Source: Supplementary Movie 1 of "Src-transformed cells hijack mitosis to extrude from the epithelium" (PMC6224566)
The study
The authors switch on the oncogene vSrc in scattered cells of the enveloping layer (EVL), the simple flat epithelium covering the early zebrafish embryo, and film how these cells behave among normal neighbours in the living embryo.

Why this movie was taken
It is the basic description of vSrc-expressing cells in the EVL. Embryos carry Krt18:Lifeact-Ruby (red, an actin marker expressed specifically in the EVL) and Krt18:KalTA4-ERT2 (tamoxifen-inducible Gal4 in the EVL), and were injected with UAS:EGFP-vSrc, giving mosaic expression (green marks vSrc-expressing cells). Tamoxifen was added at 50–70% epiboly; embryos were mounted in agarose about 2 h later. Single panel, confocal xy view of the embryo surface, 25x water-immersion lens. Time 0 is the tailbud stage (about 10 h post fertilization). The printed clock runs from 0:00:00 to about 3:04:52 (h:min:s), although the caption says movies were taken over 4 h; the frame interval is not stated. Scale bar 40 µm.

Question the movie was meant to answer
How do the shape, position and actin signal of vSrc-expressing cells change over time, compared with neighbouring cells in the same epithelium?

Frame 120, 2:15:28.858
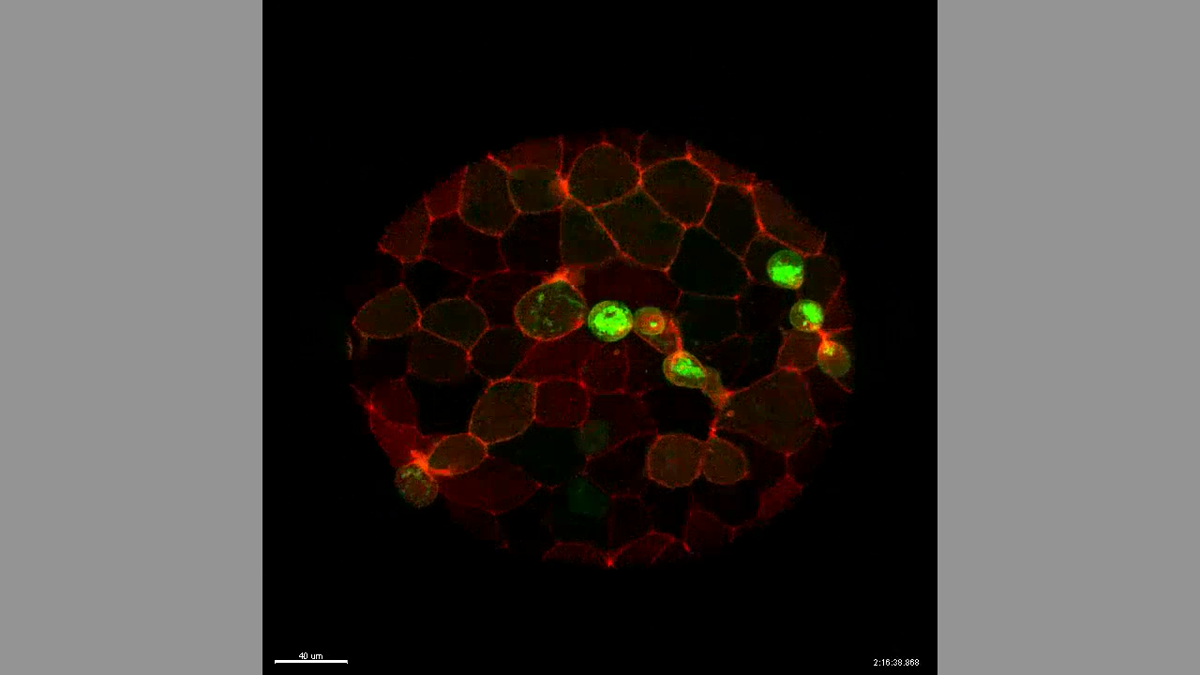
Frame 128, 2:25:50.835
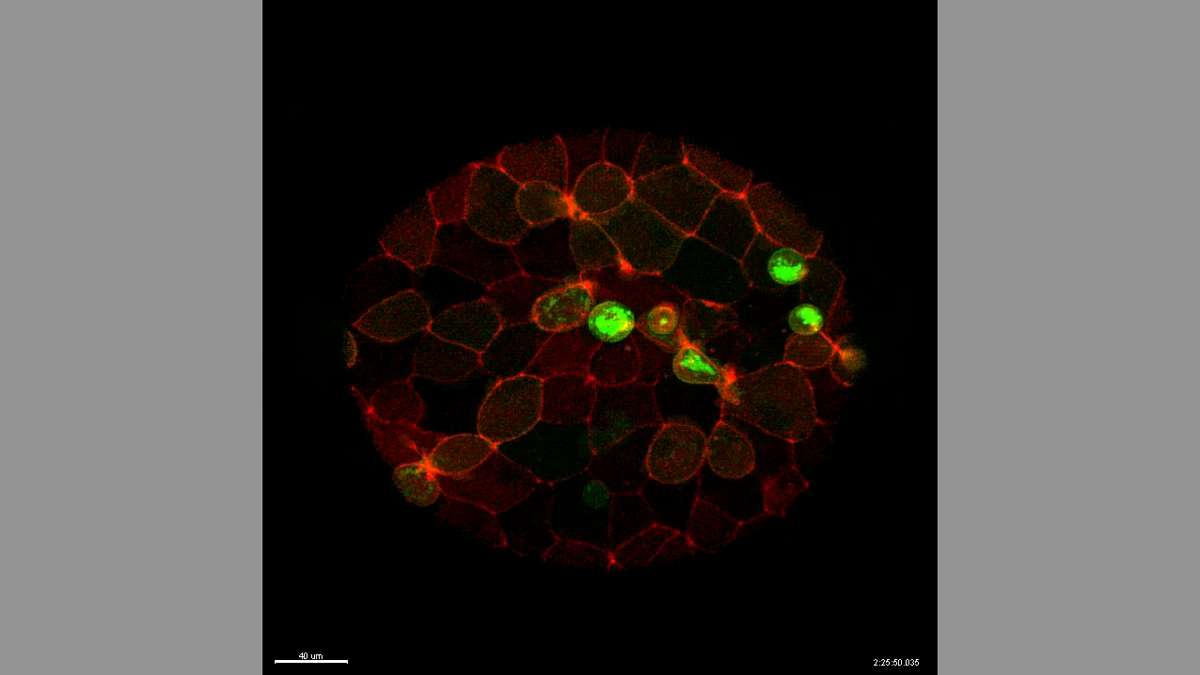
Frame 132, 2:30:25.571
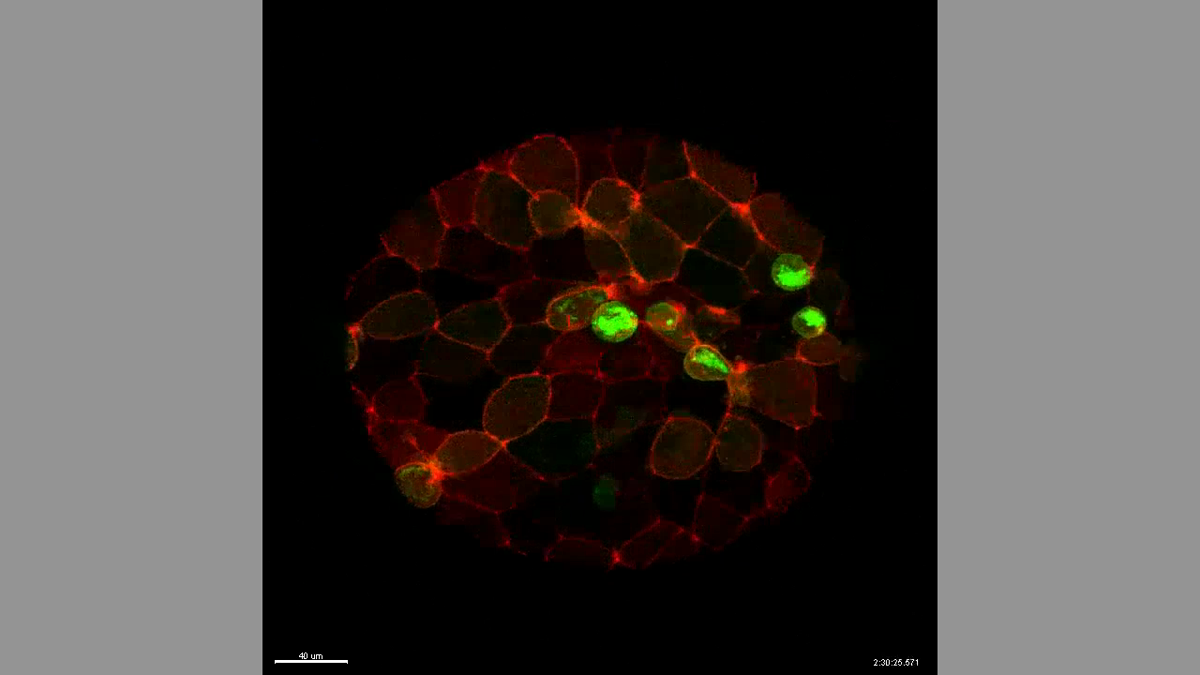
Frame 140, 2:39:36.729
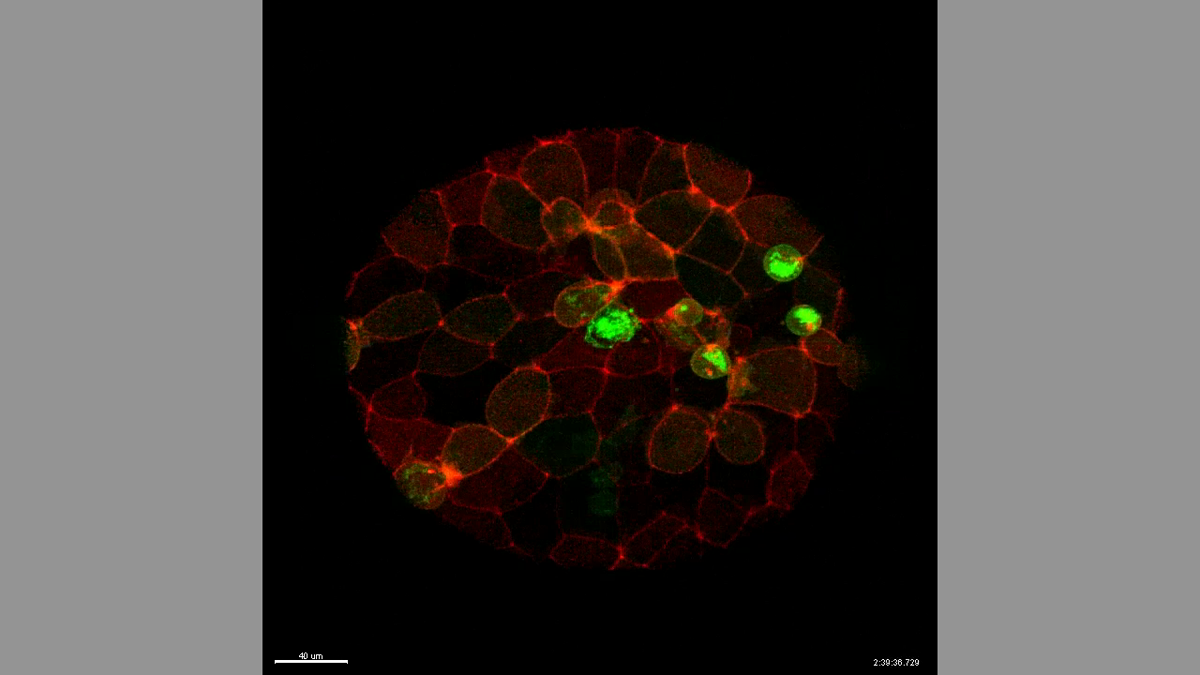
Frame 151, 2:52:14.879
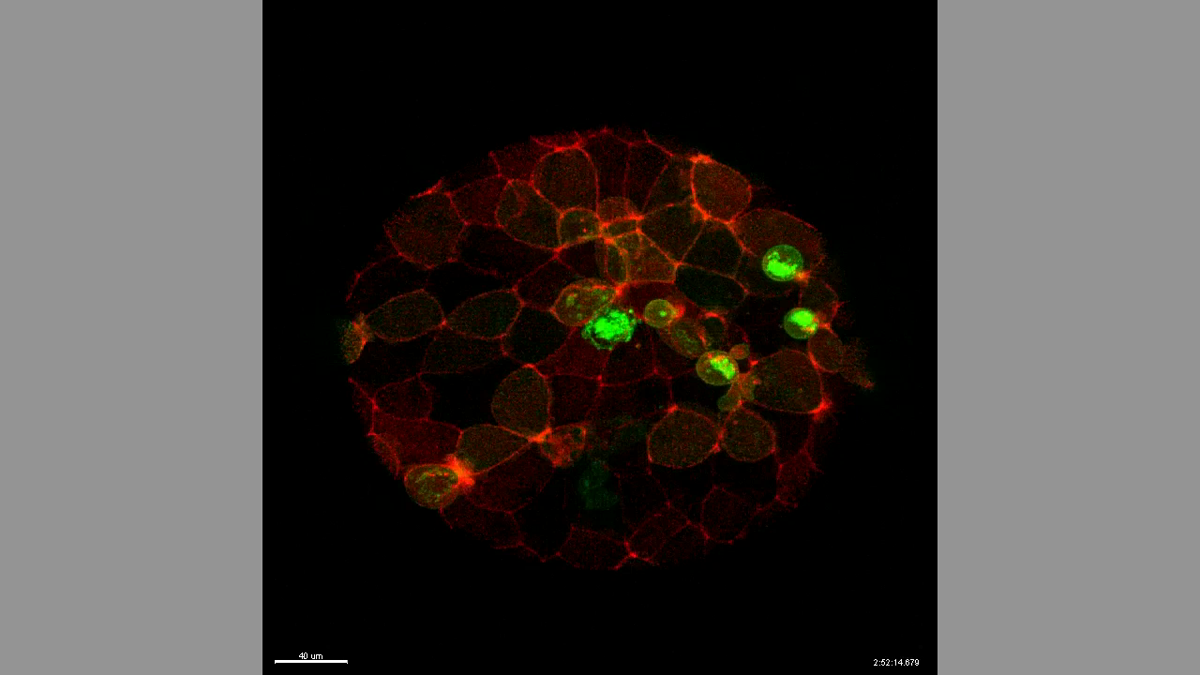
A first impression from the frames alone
The upper body fails suddenly while the basal fragment stays intact: osmotic lysis outside the barrier?. Seen: about 20 min after the split, the central upper body turns from smooth to ragged within one frame near 2:31. The notes record loss of much of its Lifeact with little EGFP loss. A far cell makes a similar change near 3:02. The central cell's basal fragment keeps a smooth outline to the end and enlarges. Established: the EVL separates embryonic interstitial fluid from a very dilute medium. Inference: a body cut off on the outside has lost its connection to interstitial fluid and its junctional seal, so it could swell and burst, while the piece below stays in protected fluid. Rupture would then follow from which side of the barrier a piece ends on, rather than being programmed by vSrc. Regulated lysis or secondary necrosis after apoptosis remain possible.

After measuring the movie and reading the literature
Some cell halves shed outside embryos suddenly burst
When oncogene-expressing surface cells of a zebrafish embryo are pinched off, some of the bodies pushed outside abruptly lose their soluble contents (5 of 8 followed, 4 of them within about one frame), which looks like membrane rupture; whether the dilute outside water causes it was not tested.

The cause proposed by the first reader, osmotic lysis, cannot be tested here, and its simplest prediction, swelling before failure, is met in at most one of three measured bodies. The event itself is real. In cell 1 of the source paper the outer body separates from a smaller piece below the sheet at about 2:10. About 22 minutes later, between frames 132 and 133, it turns from a smooth sphere to a ragged remnant, loses nearly half of its Lifeact at once and about 60% within three frames, and its side-view silhouette falls 14%. Other rounded bodies do not change then, so focus, display or compression does not explain it. A far body fails at frame 160; a third stays intact for at least 48 minutes. Green seems spared, but saturation hides its loss.

Across five movies, five of eight outer bodies fail and three are intact at the end. In Movie 8 one body loses its cytosolic cyclin B1-GFP in one 6-minute step while its radius jumps 13%, reaching about 22% larger; a second appears to follow, by eye only. In Movie 10, one cell split without vSrc and with the apoptosis inhibitor XIAP, the apical piece fades and then drops to a granular ghost while the basal piece stays bright. Movies 4 and 5 each end with an intact outer body after short follow-up. Sudden loss of soluble contents is best read as membrane rupture. One case without vSrc suggests that vSrc is not required, but it is a single cell.

For an osmotic contribution: the mounting medium was fish water, interstitial fluid in explants is about 250 mOsm/L, and in both pairs that could be followed the inner piece outlived the outer. Against it: the central body rounds rather than clearly swells, the far body grows about 5% in radius and then stays level for about 15 frames, Movie 8 shows no swelling until the failure step, remnants in Movie 1 shrink, delays vary widely, and the outer surface had faced the bath since the start. The outer piece also receives the nucleus, so side of the barrier is not isolated as the cause. Enlargement of the inner fragment is not supported, and the far inner fragment cannot be followed.

The paper says that apical parts died, presumably by anoikis, citing this cell; Figs 1, 4 and 9 contain the events without comment on rupture in the parts read. Lysis of the apical part of a periderm cell extruded both ways is already described after inflammasome activation. This is a new case of a known kind. Isotonic medium and a bath dye would decide the cause.

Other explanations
1. Anoikis or apoptosis ending in secondary necrosis (the authors' 'presumably via anoikis'), 0.25. For: failure follows detachment after a variable delay. Against: the text says cells are cleaved-caspase-3 negative before and after extrusion; the one Movie 10 apical piece fails with XIAP; no fragmentation beforehand. Fixed samples may miss the failure moment.
2. Regulated lysis (inflammasome-like), 0.15. For: ASC-triggered periderm cells lyse after apical extrusion. Against: those mostly reached lysis 5-10 min after illumination; no marker here.
3. Intrinsic inequality of the two pieces (nucleus, size, vSrc load, mitotic state), 0.35, overlapping with others. For: the nucleus always goes to the apical part. Against: nothing here excludes it; in Movie 10 the apical piece looks the smaller, so size alone is a poor explanation there.
4. Photodamage, 0.1. Against: the dim cyclin-GFP body fails too.
5. Artefact (drift, focus, compression, display), below 0.05 for Movie 1; focus could contribute to the slow fade in Movie 10.
Rivals overlap and do not sum to one.

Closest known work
PMC10328535 (opened by passages): nearest. After ASC specks, larval periderm cells extrude apically, basally or both; in mixed cases the apical part 'rounded up and lysed' while another part was extruded basally, and DRAQ7 labels a cell lysing after full extrusion. Same: lysis of the outside part of a split surface cell. Left as new: abrupt failure in vSrc-extruded EVL bodies, tens of minutes after an anillin-ring split, and one case without vSrc and with XIAP.
PMC6224566 (source, opened): same cell; apical part dies, presumed anoikis.
PMC5450835 (opened by passages): interstitial fluid about 250 mOsm/L; premise only.
PMC7750460 (abstract start only): membrane rupture of cultured CHO cells in hypotonic solutions; general mechanism.
PMC10446194 and PMC4973367 (abstract starts only): hypotonic stress plus epithelial defects in zebrafish epidermis; shed bodies not mentioned in the part seen.

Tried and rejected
Global step or drift at frame 133: rejected, other bodies keep their red. A first tracker lost the central body throughout and was replaced. A fill-based segmentation merged the central body with its fragment before about frame 124; those areas were not used. Basal-fragment enlargement: not supported in xz. Consistent pre-failure swelling: not found (at most 1 of 3). Far basal fragment as counterexample: not counted, because it may leave the stack. Movie 8 right body: edge fit too poor to quote. Not run: viewing the Supplementary Fig. 2 and 8 images, Movie 11, and any osmotic, dye or reporter test (none available).

